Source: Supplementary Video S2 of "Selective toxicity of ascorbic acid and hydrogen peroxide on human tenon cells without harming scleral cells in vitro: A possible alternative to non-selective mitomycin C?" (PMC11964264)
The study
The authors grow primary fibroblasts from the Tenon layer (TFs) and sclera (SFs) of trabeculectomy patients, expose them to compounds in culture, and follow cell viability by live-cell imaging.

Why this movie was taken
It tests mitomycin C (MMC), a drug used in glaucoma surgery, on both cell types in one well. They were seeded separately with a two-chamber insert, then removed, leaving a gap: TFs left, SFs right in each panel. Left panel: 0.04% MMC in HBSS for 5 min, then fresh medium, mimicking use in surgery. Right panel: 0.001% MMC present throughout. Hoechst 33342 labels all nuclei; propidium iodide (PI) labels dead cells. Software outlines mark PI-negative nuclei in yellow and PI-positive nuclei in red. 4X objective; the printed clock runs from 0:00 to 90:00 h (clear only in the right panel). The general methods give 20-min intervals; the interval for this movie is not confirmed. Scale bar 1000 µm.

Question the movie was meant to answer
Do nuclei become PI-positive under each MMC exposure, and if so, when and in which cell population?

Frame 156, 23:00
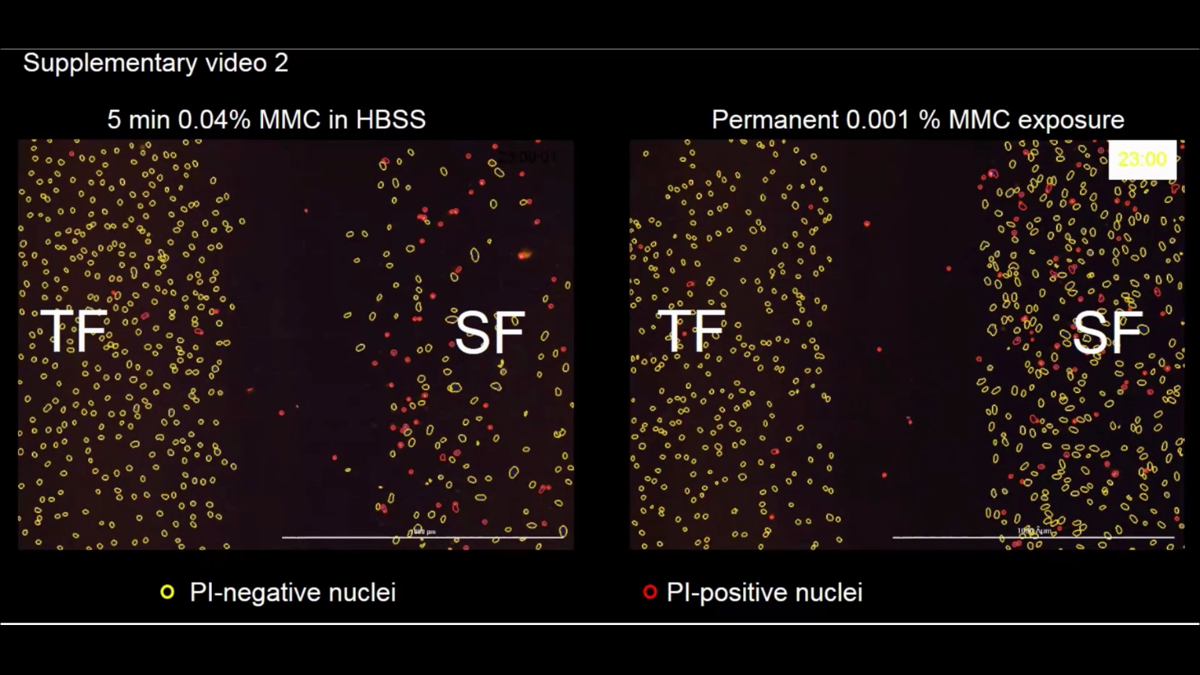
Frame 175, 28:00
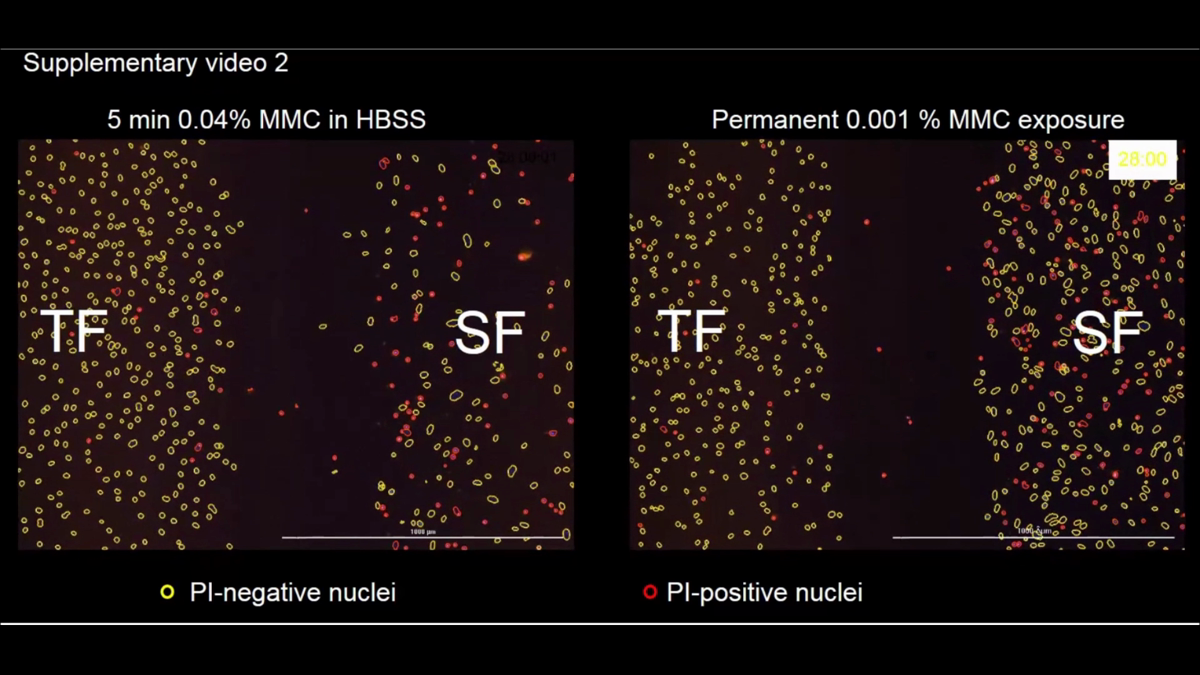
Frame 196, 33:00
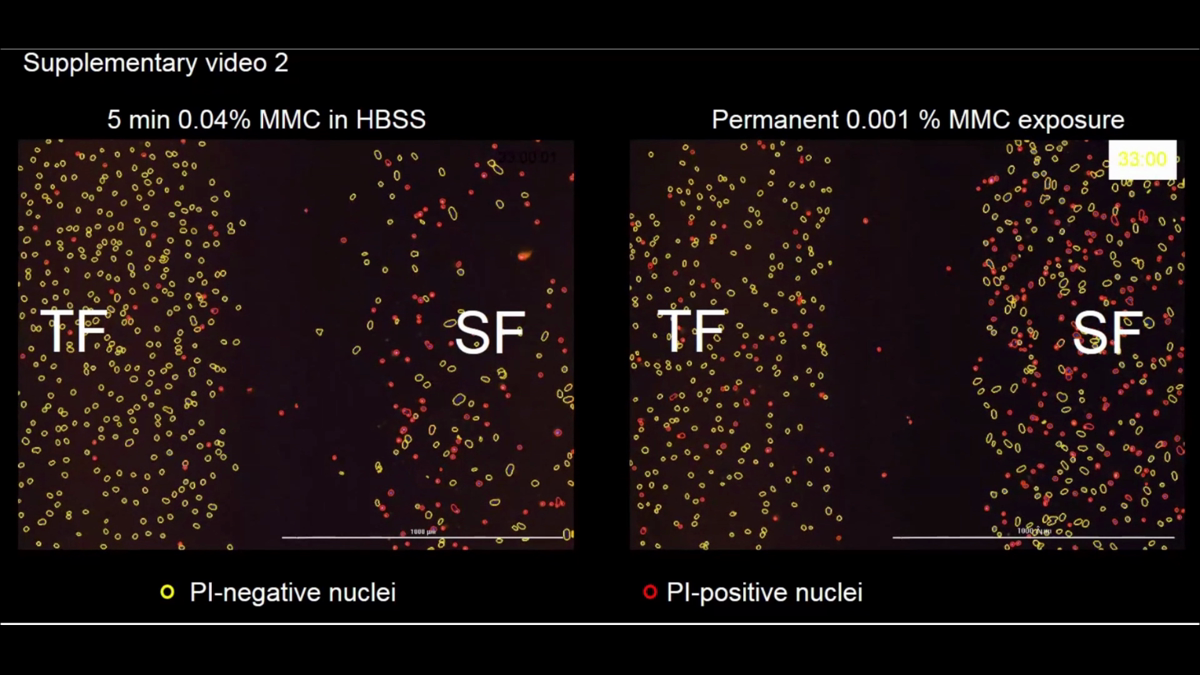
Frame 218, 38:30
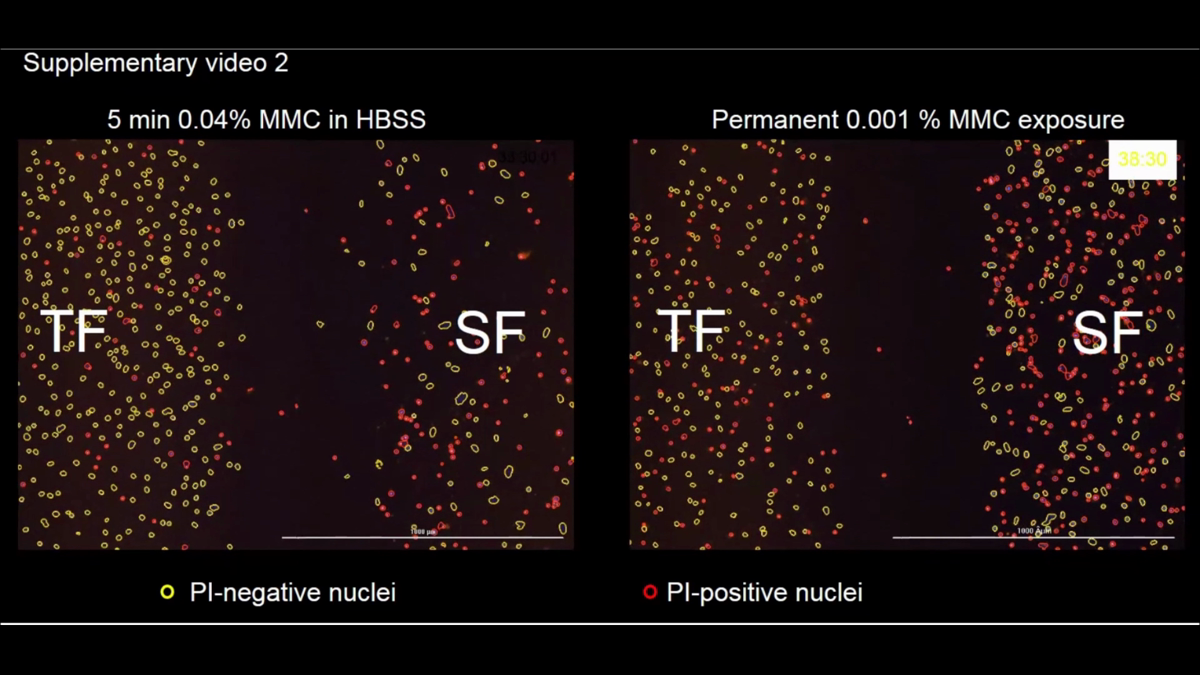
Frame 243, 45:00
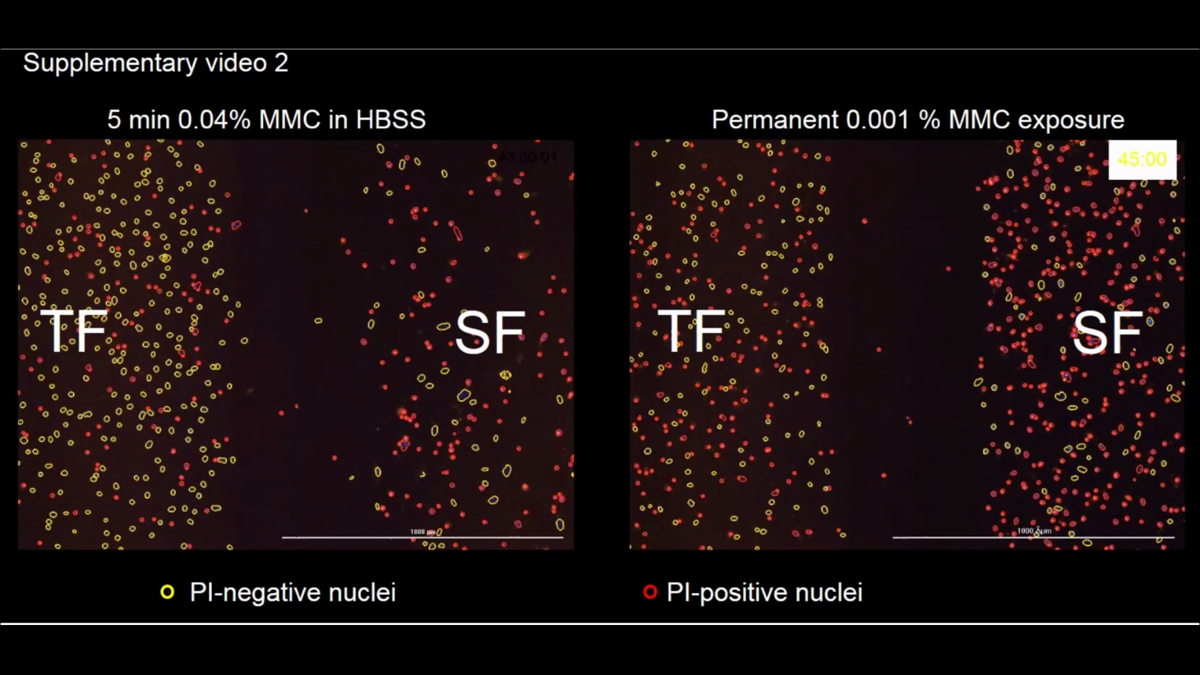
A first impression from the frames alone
Once death is under way after the pulse, TFs and SFs may die at a similar rate per surviving cell; the TFs mainly start later. A calculation on the approximate fractions in the notes gives this pattern. Pulse-treated SF survivors fall from about 71% at 23:00 to 52% at 33:00, 40% at 38:30, 29% at 45:00 and 20% at 52:30, a hazard that levels near 0.05 per hour. Pulse-treated TFs start about 20 h later and also level near 0.05 per hour after about 52:30 (60% to 33%, 17% and 10% surviving). Under permanent MMC the hazard appears to keep rising in both types, to about 0.12-0.13 per hour. A possible reading is that the pulse leaves a fixed lesion load that kills at a constant rate after a cell-type-specific latency, while continuous drug keeps adding lesions. The fractions are rounded, pulse-treated SFs are sparse, and the last SFs fall below this rate.

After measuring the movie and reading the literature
Tenon cells died later, not slower, in one well
In the one filmed well given a short drug pulse, about 324 Tenon cells followed nearly the same death curve as about 138 scleral cells but some 22 hours later, whereas the paper's averages over replicates show Tenon cells dying later and also more slowly.

Mitomycin C kills both fibroblast types slowly, scleral cells first. Do Tenon cells merely start late, or also die more slowly? The test that would settle this, onset and hazard per well across replicates and donors, cannot be run: there is one filmed pulse well and the paper plots only means. Those means go against equal rates.

What is seen. In this well, about 324 Tenon and 138 scleral nuclei were counted. Scleral cells reached 90, 75, 50 and 25% survival at 13.8, 22.8, 34.8 and 47 h; Tenon cells at 36.8, 45, 57 and 72 h. The delay was 21-24 h at 8 of 8 levels. Between half and one-fifth surviving, on roughly 97 Tenon and 41 scleral deaths, risk per living cell was 0.051 and 0.056 per hour, ratio 0.95 with interval 0.63-1.36. Sub-regions agree. Equal rates are therefore compatible with this well, not proven.

What is not confirmed. Scleral risk did not level: it climbed from 0.016 to about 0.07 per hour until about a dozen objects, partly specks, remained. Only the Tenon risk looks level late on. Constant-rate-after-onset fits were clearly worse than gradual curves. Under permanent drug, risk reached 0.11-0.14 per hour, but too few cells remained to call it rising. There the Tenon/scleral ratio was 0.66 (0.45-1.03), leaning against equality, although a shifted whole curve fitted well. Concentration differs 40-fold, so pulse and continuous exposure cannot be compared mechanistically. The shift fit puts scleral onset before time zero, so it is only a description.

What the paper shows. At 74 h about 78% of this well's Tenon cells were PI-positive, against about 52% with error bars near 15 points in Fig 1e and 49.4% in Fig 1d. Read by eye, Fig 1e gives late Tenon risks of 0.021-0.023 versus scleral 0.036-0.049 per hour, with the delay growing from 29 to 42 h. Averaging wells with different onsets can flatten such curves, so equal rates within wells are not excluded, but they are unlikely as a rule. HBSS controls stay flat, arguing against imaging as the cause of these deaths.

The paper gives earlier scleral death as LT50; the passages read do not separate delay from rate. Using onset and death rate is established, and late rising killing is known from multi-hit models.

Cause is untested: lesions, repair, cell cycle and drug activation were not measured. My conclusion is a sound one-well measurement of an almost pure delay, probably not general.

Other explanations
1) Pure delay with equal late rates in every well. For: this one well. Against: Fig 1e means; permanent panel ratio 0.66 (0.45-1.03). About 0.12. 
2) Pure time-stretch. Against in this well: ratio 2.33 to 1.45, nll worse by about 14; in Fig 1e the ratio also falls, 3.7 to 2.0. About 0.1. 
3) Fixed lesion load killing at constant rate after a latency (first reader). Lesions untested. The constant-rate-after-onset form is against the data: delayed-exponential AIC 2754 vs 2615 (TF) and 1176 vs 1158 (SF) for gradual curves, and SF hazard keeps climbing. Below 0.1. 
4) Continuous drug adds lesions, so hazard keeps rising. Cannot tell: 40-fold different concentration, few late survivors. 
5) Outline or PI-threshold artefact. Against: counts near-stable, size cut-offs move milestones by 0-3 h. About 0.05 for the delay; likely for part of the SF tail. 
6) Density: pulse SF 138 vs TF 324. The order of death persists in the permanent panel with SF 309 vs TF 259, so density alone does not explain the order; an effect on rates is not excluded.

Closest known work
PMC11964264 (source, opened) is nearest: same cells and exposures, SFs earlier, LT50 only. Left as new: the split into delay and hazard in one well, which its own means do not generalise. 
PMC7394473 (Drug GRADE; opened, passages): death onset time and death rate as drug-response descriptors; same decomposition, other cells, no TF/SF comparison. 
PMC7386628 (opened, passages): multi-hit T-cell killing gives late, rising kinetics and counts alone could not identify parameters; same kind of curve, other system. 
PMC7310836 (opened, passages): MMC toxicity in Tenon fibroblasts at fixed endpoints; no scleral cells or hazards in those passages. 
PMC6761181 (not opened; abstract opening): effects lasting days after transient MMC in corneal cells.

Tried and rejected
First segmentation run gave no output; replaced by sparser sampling. Splitting sheets top/bottom and near/far gave no gradient explaining the pulse result; permanent TF sub-regions varied 0.057-0.102/h. Size cut-offs of 8, 14 and 20 px moved milestones by 0-3 h. The free ramp fit for pulse SF was unbounded, so fitted SF plateaus are not used. S5 and S6 contain no MMC. Single nuclei were not tracked. Bootstraps resample cells within one well and say nothing about well-to-well variation.

